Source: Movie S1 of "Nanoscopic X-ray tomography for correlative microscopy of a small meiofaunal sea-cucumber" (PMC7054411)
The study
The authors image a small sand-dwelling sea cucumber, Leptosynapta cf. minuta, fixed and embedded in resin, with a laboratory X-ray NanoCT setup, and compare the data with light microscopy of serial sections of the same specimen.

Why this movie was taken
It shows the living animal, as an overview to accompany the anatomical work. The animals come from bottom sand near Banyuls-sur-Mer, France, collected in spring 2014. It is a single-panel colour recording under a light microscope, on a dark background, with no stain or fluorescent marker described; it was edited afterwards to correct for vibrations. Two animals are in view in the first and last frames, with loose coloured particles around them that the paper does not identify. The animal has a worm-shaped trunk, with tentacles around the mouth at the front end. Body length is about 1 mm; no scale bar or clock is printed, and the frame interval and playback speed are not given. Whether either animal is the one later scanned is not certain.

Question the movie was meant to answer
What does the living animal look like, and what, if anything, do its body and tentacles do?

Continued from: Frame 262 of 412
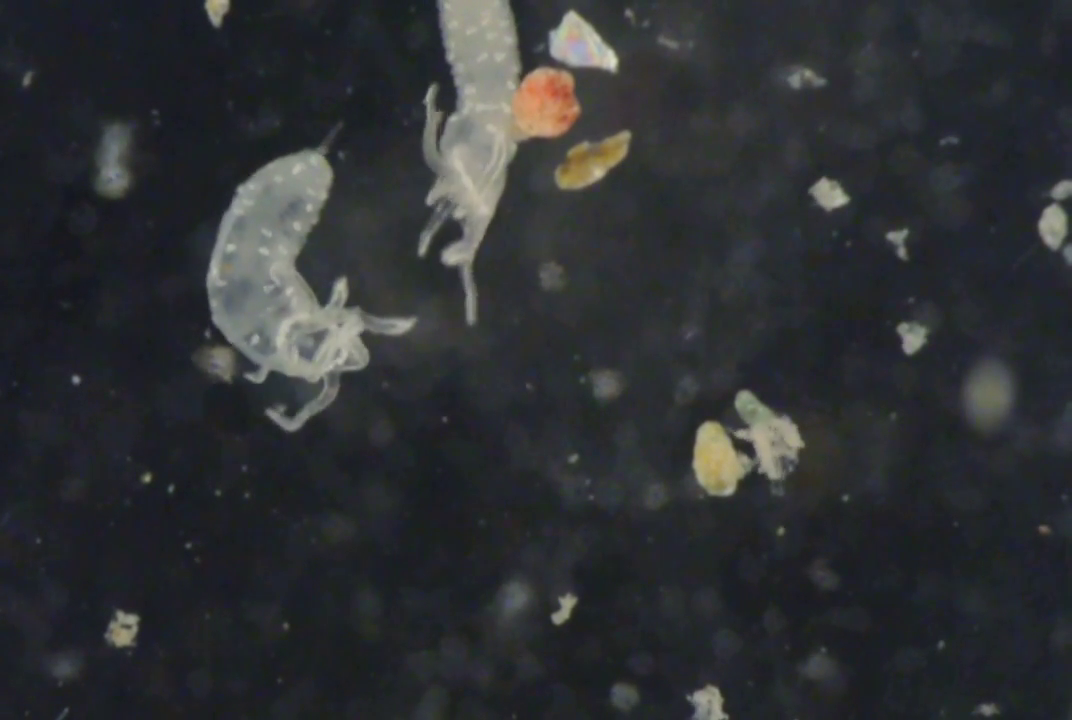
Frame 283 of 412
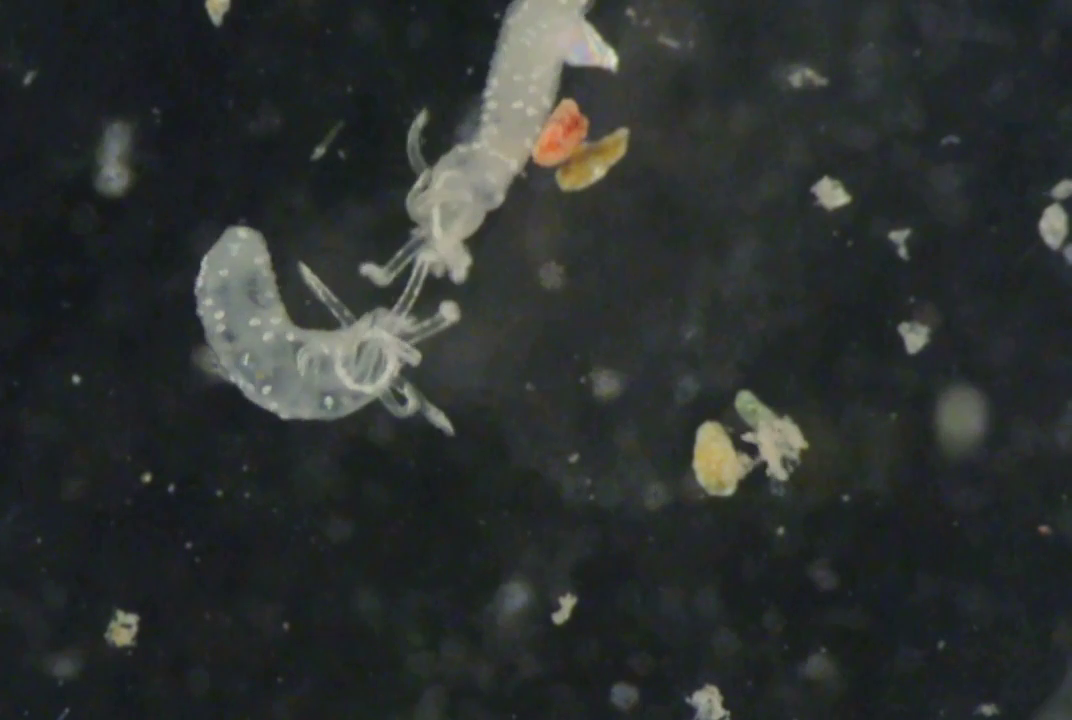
The two animals now meet crown to crown, and both seem to take part. The freer animal turns its front toward its neighbour, opening its ring to almost a full circle, and raises a tentacle that meets the neighbour's long tentacle tip to tip. They part quickly: the neighbour's tentacle curls back, while the freer animal's stays straight and swings toward its own rear, probably stiffened by water-vascular fluid. Another tentacle then reaches the neighbour's crown and is drawn out straight and thin by the end, as expected if a sticky tip holds under slight tension, though overlap in depth remains possible.

This renewed contact argues against reading the earlier uncurling as avoidance. Touch or chemical exploration is the simplest explanation; nothing shows feeding or mating.

Meanwhile the neighbour's trunk swings against the reddish particle, which turns and shifts toward the brownish one. Here the trunk, rather than a tentacle, probably pushes it.

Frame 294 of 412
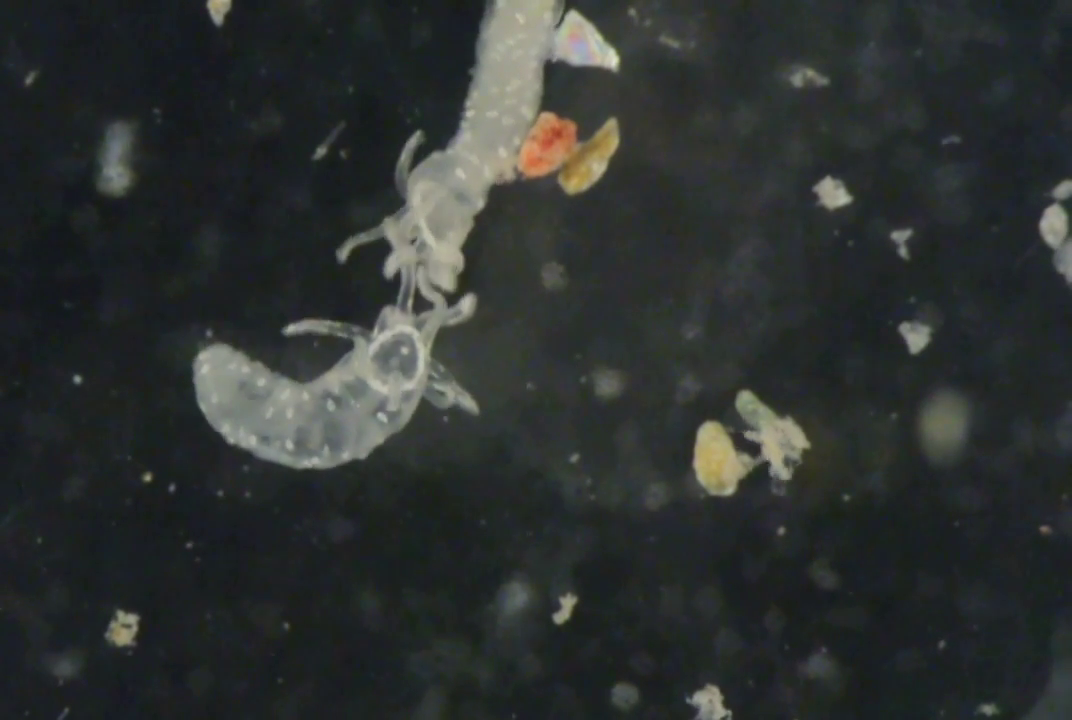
The two crowns stay linked and draw closer. The bridging tentacle belongs to the freer animal: its base lies in that crown and its rounded tip rests on the neighbour's. It remains straight as the freer animal's body pivots and its rear swings away, which favours a real adhesive hold over chance overlap. Its visible length then decreases as the freer crown advances, probably because its wall muscles shorten, although trunk muscle could also move the crown.

Alongside it, the neighbour extends another tentacle onto the freer animal's raised one; their tips meet, then part, and the neighbour's folds back while the other swings toward its own rear. This resembles brief probing beside a longer hold. By the end, a further curved tentacle appears to join the crowns.

The neighbour's trunk sways away from the reddish particle's far side, yet the particle follows it. Pushing alone would not explain this, so the skin probably clings to it; in other synaptids, anchor-shaped ossicles help skin catch surfaces. Neither animal is seen feeding.

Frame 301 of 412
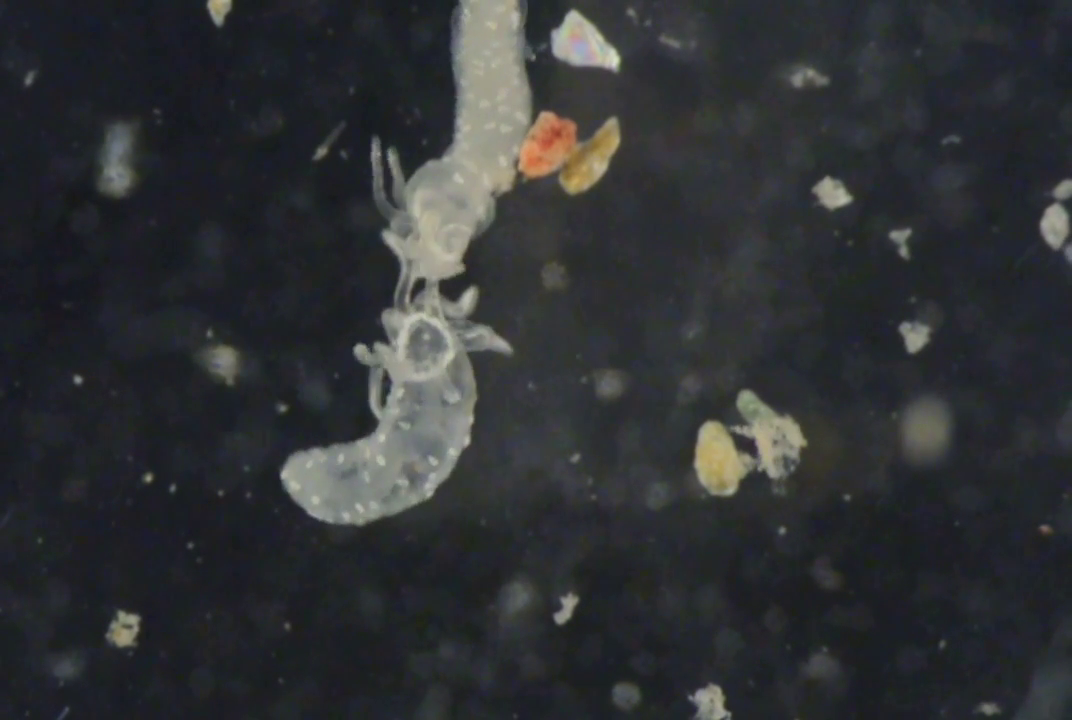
The animals stay linked by their crowns while the freer one swings its trunk around that attachment. The bridging tentacle stays straight as the rear sweeps through a wide arc, so a lasting adhesive hold is more convincing. The ring shifts far less than the rear, consistent with the crown acting as a pivot while longitudinal muscle bends the trunk. The bridge does not keep shortening, so the crowns are no longer clearly being pulled together.

Beside it, the curved contact parts early, with one tentacle folding away and another reaching across. Later a second straight link appears between the crowns; its owner is unclear. Brief touches are thus made and broken around one steadier hold. The neighbour's outward tentacle swings back toward its trunk, and the freer animal's long tentacle folds down along its own flank. Near the neighbour's mouth a tentacle coils, without visible food.

The neighbour's trunk sways again, but the reddish particle now stays put, which weakens my suggestion that the skin clings to it.

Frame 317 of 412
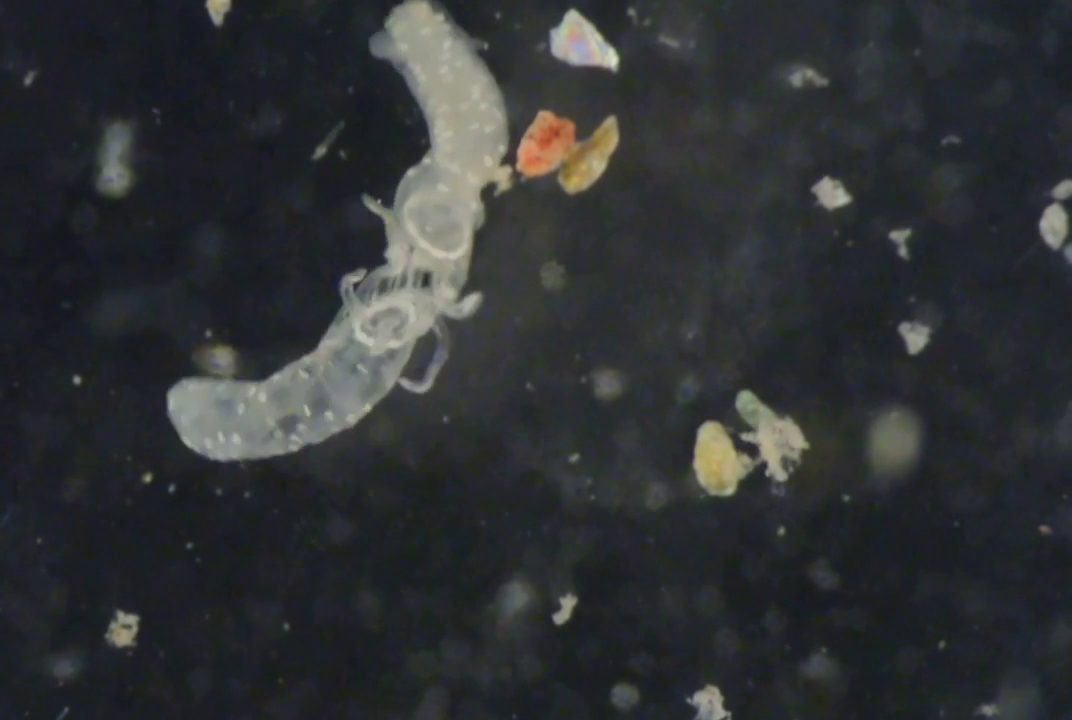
The two animals strengthen their hold on each other: the single bridge and its neighbours give way to a row of short, straight, parallel strands between the crowns, so several tentacles probably now adhere at once. Each translucent tentacle can show two bright edges, so the strands cannot be counted as tentacles, and their owners remain unclear.

The freer animal's swing around its neighbour's crown slows, stops and then reverses. Both heads tilt as this happens: the freer animal's ring flattens from nearly round, while the neighbour's opens into a broad oval. The freer animal's trunk then unbends slowly before its rear travels fast back the way it came and on toward the neighbour's flank. The strands stay straight through this return swing, suggesting they carry it as a shared pivot. Longitudinal muscle on the formerly outer side probably drives it, although the neighbour also bends, bringing its rear into view.

One long, hooked tentacle unfolds beside the link and sweeps back toward the freer animal's rear, so searching continues despite the hold. The reddish particle stays behind as the neighbour's flank moves away, further weakening skin clinging. No feeding is visible.

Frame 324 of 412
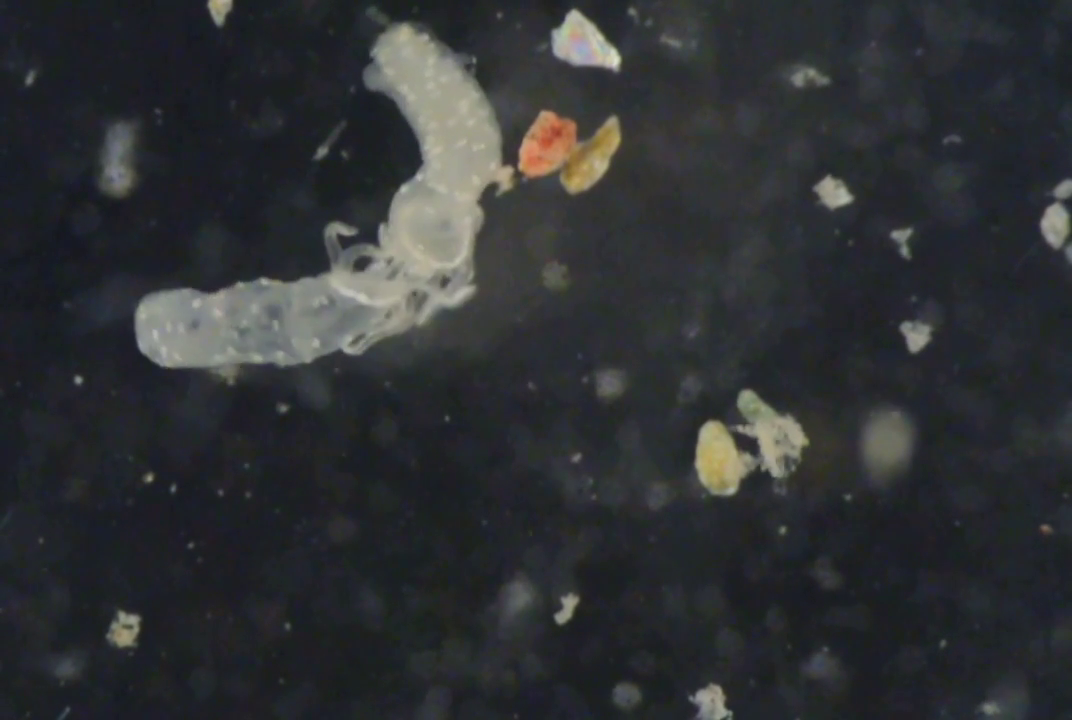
The freer animal draws its crown right up to its neighbour's while its trunk keeps swinging in the same direction, toward the neighbour's flank. At first little changes; then its head tilts quickly, its ring closing from an open oval to a narrow arc, and its rear follows more steadily until the angle between the two trunks has narrowed to nearly a right angle. Because its ring moves much more than the neighbour's, the freer animal covers most of the gap. Shortening of adhering tentacles probably helps, although trunk bending and tilt could produce some of this apparent closeness.

The row of straight strands shortens and breaks up, leaving an arched tentacle on the inner side and a slanting bundle on the outer side. The shared pivot I proposed is therefore a changing set of contacts rather than a fixed hinge. The tentacle hooked toward the freer animal's rear folds against its flank, while another rises into a free hook. The crowns now overlap too closely to tell whether any tentacle enters a mouth.

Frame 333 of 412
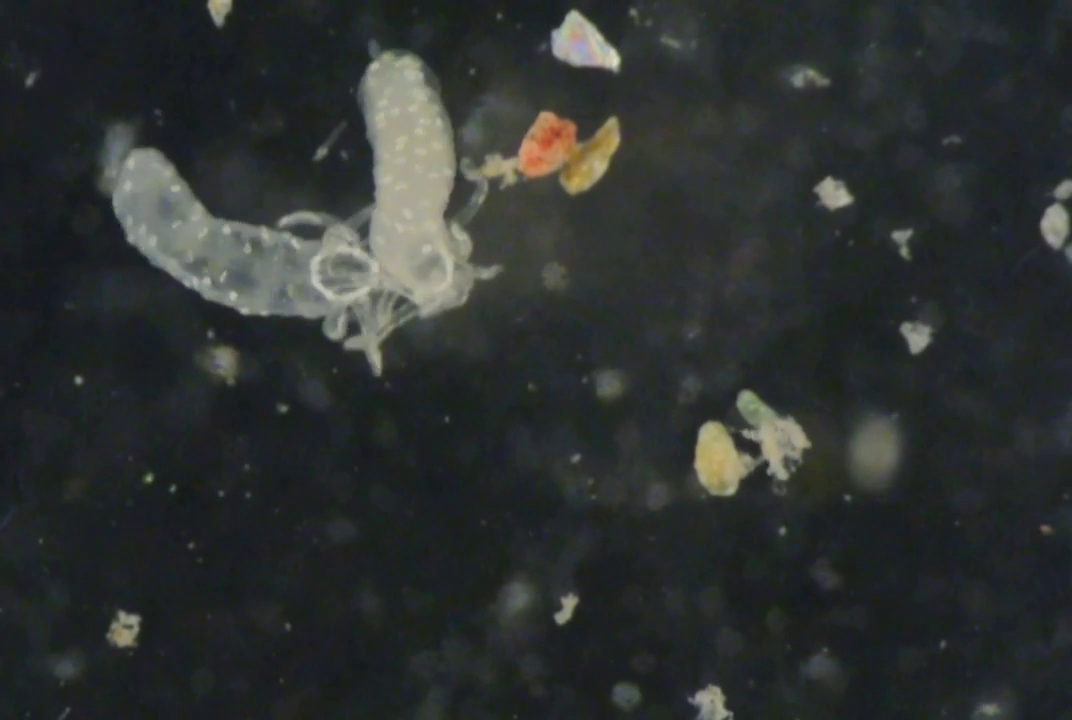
The linked animals keep folding together: after a brief pause, the freer one tilts its head again and carries its rear on in the same direction, toward its neighbour's side, so the angle between the trunks narrows from about a right angle to roughly half that. Its ring opens quickly from a narrow arc to nearly a circle, while its trunk curves so that the side facing the neighbour becomes concave. Longitudinal muscle probably now shortens on that side. The neighbour meanwhile straightens its bent trunk and its ring narrows, so both bodies are actively changing posture.

Their crowns remain close, but the contacts are rearranged. Two blunt tentacles cross on the outer side and bring their tips together, while straight strands reappear between the crowns; a new shared grip is likely, though overlap remains possible. The freer animal lays one tentacle back along its own flank. The neighbour extends another to the pale fragment beside the reddish particle. That fragment stays there as the neighbour's trunk moves away, giving no support for lasting skin adhesion. No feeding is visible.

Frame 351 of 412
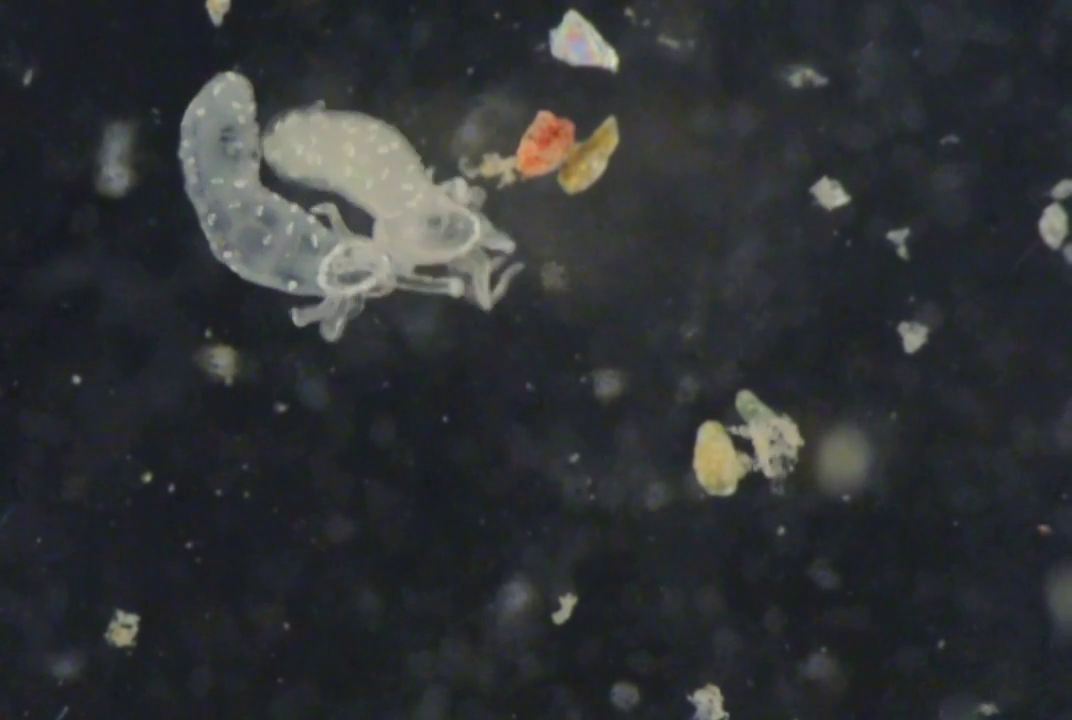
The two animals loosen their crown-to-crown hold while bending their trunks toward each other. The freer animal acts first: its rear swings steadily inward, deepening the curve on the side facing its neighbour, then nearly stops. The neighbour changes little until late, when it bends quickly and its rear comes up against the freer animal's trunk as its head turns outward. Each trunk probably bends by shortening longitudinal muscle on its concave side. Because these bends occur at different times, a single shared pull is unlikely to drive both.

The crossed tentacles separate early and the fan of strands disappears, so the shared grip I suggested was brief, or only overlap. As the crowns part, a straight, blunt-tipped tentacle spans toward the neighbour, so contact may persist there. The neighbour also withdraws its tentacle from the pale fragment, which stays put, then extends and refolds another outward. The freer animal lifts its tentacle off its own flank into a hook. Exploration continues, with no visible feeding.

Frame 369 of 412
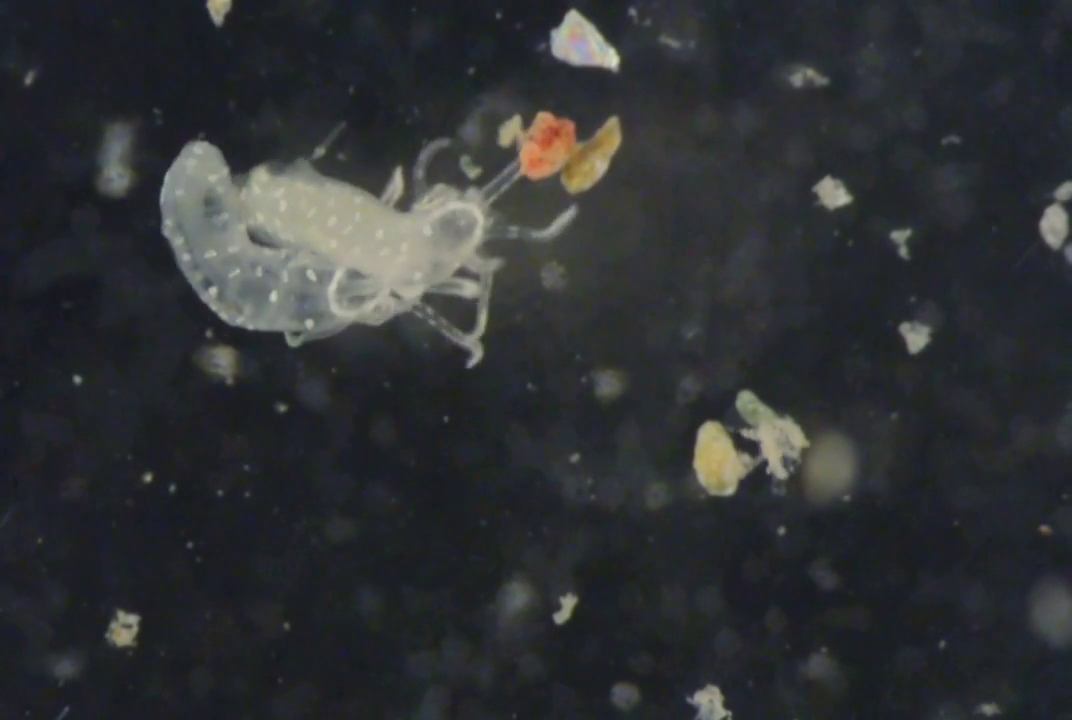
The two animals press flank to flank, then each does something different. The gap between them closes early as the neighbour's curved trunk straightens and comes to lie partly over the freer animal's crown, reversing the loosening I described. Later the freer animal's rear draws in toward its crown, faster toward the end, probably because longitudinal muscle shortens. The neighbour hides too much of that trunk to tell whether it also widens. Its ring narrows and tilts early on.

Meanwhile the neighbour resumes searching outward. It unfolds several tentacles toward the particles; the pale fragment then swings up beside the reddish one, and a small piece appears left apart. This is good evidence that tentacles moved it, although pushing and sticking look alike. By the end one tentacle stretches straight to the reddish particle, possibly gripping it, while others hook or reach freely.

On the other side of the crowns, one tentacle extends early and its tip stays roughly in place; by the end a second tentacle, probably the freer animal's, meets it. Neither animal is seen feeding.

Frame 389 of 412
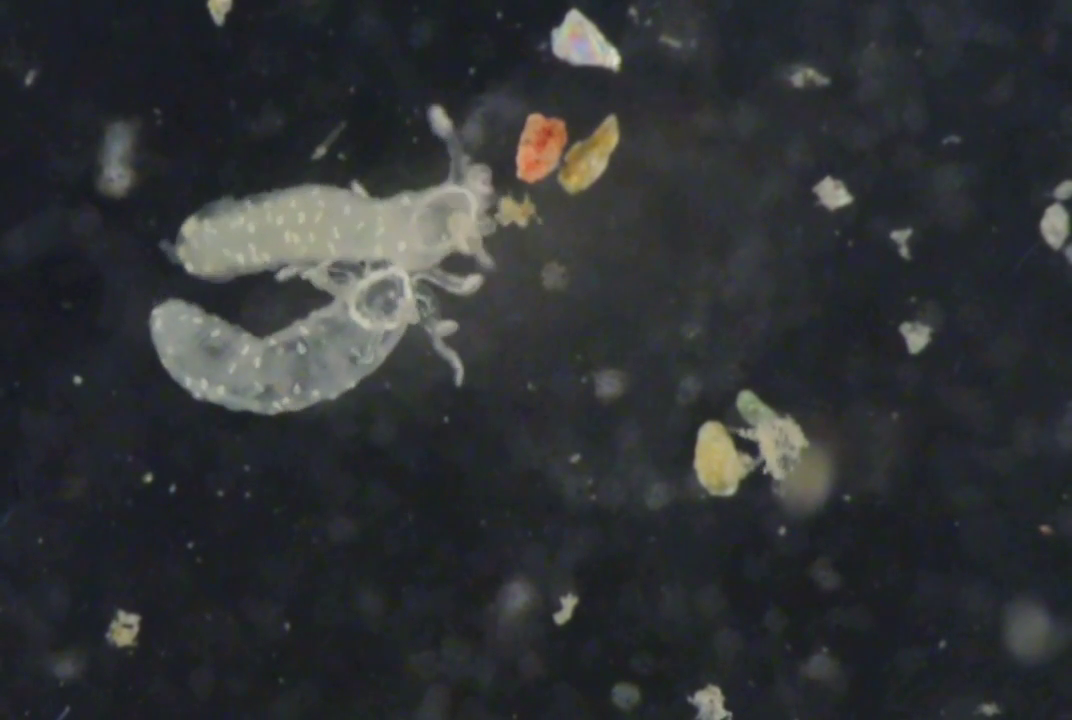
The neighbour now carries a particle right to its crown, the first convincing feeding-like stroke and a change from my repeated finding that nothing was brought in. Early on, the pale fragment quickly leaves the reddish particle's side and reaches the mouth region, probably stuck to a tentacle that shortens or curls inward. It stays there while the crown works around it, then lies just outside by the end. The animal may have sampled and rejected it, or scraped food off its surface; swallowing is not visible. A second tentacle reaches toward the reddish particle until late, then lifts into a blunt-tipped hook as that particle separates slightly from the brownish one.

The neighbour's trunk lengthens rearward, probably by circular muscle squeezing. The freer animal swings its rear steadily away, its ring opening nearly to a circle. One of its tentacle tips stays almost in place after a small early shift, probably anchored. The crowns stay close, with tentacles folded between the bodies.

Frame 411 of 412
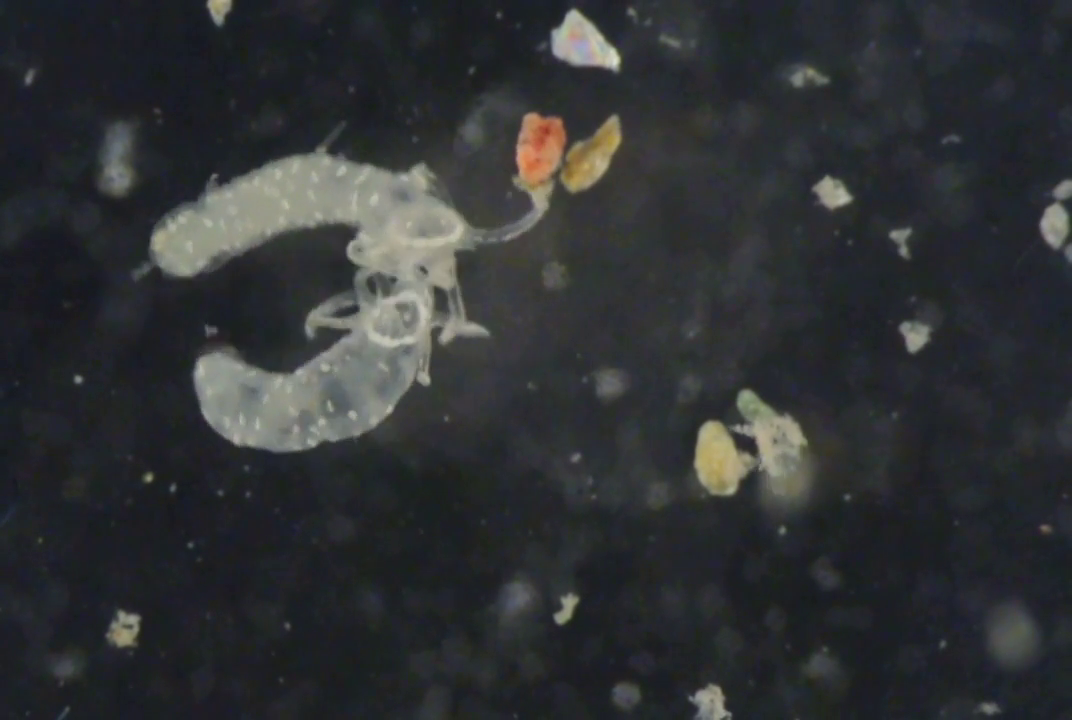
The neighbour returns the pale fragment to the reddish particle, then bends its crown back to the freer animal while one tentacle stays on the fragment. Early on, its head swings toward the particles and the fragment moves with it, coming to rest against the reddish one. This favours sampling over swallowing, though food could have been scraped off. A tentacle then settles its tip on the fragment, which turns. As the head moves away the tentacle lengthens between that tip and the departing crown, probably extended by water-vascular fluid. By the end the tip has shifted to the fragment's far arm while the reddish particle hardly moves, suggesting a hold under little tension and continued interest rather than simple rejection.

The neighbour's trunk arches, probably by longitudinal muscle shortening on the side facing the freer animal. Several tentacles now join the crowns, so the crown-to-crown contact is renewed. The outermost straight one grows out of the neighbour's crown, blunt tip first, and meets a tentacle of the freer animal; the owners of the others are unclear. The rears touch midway, then separate as the freer animal's swings away late.

The movie ends with both animals still exploring: tentacles probe, grip and release while muscular trunks bend and pull. Swallowing was never visible.

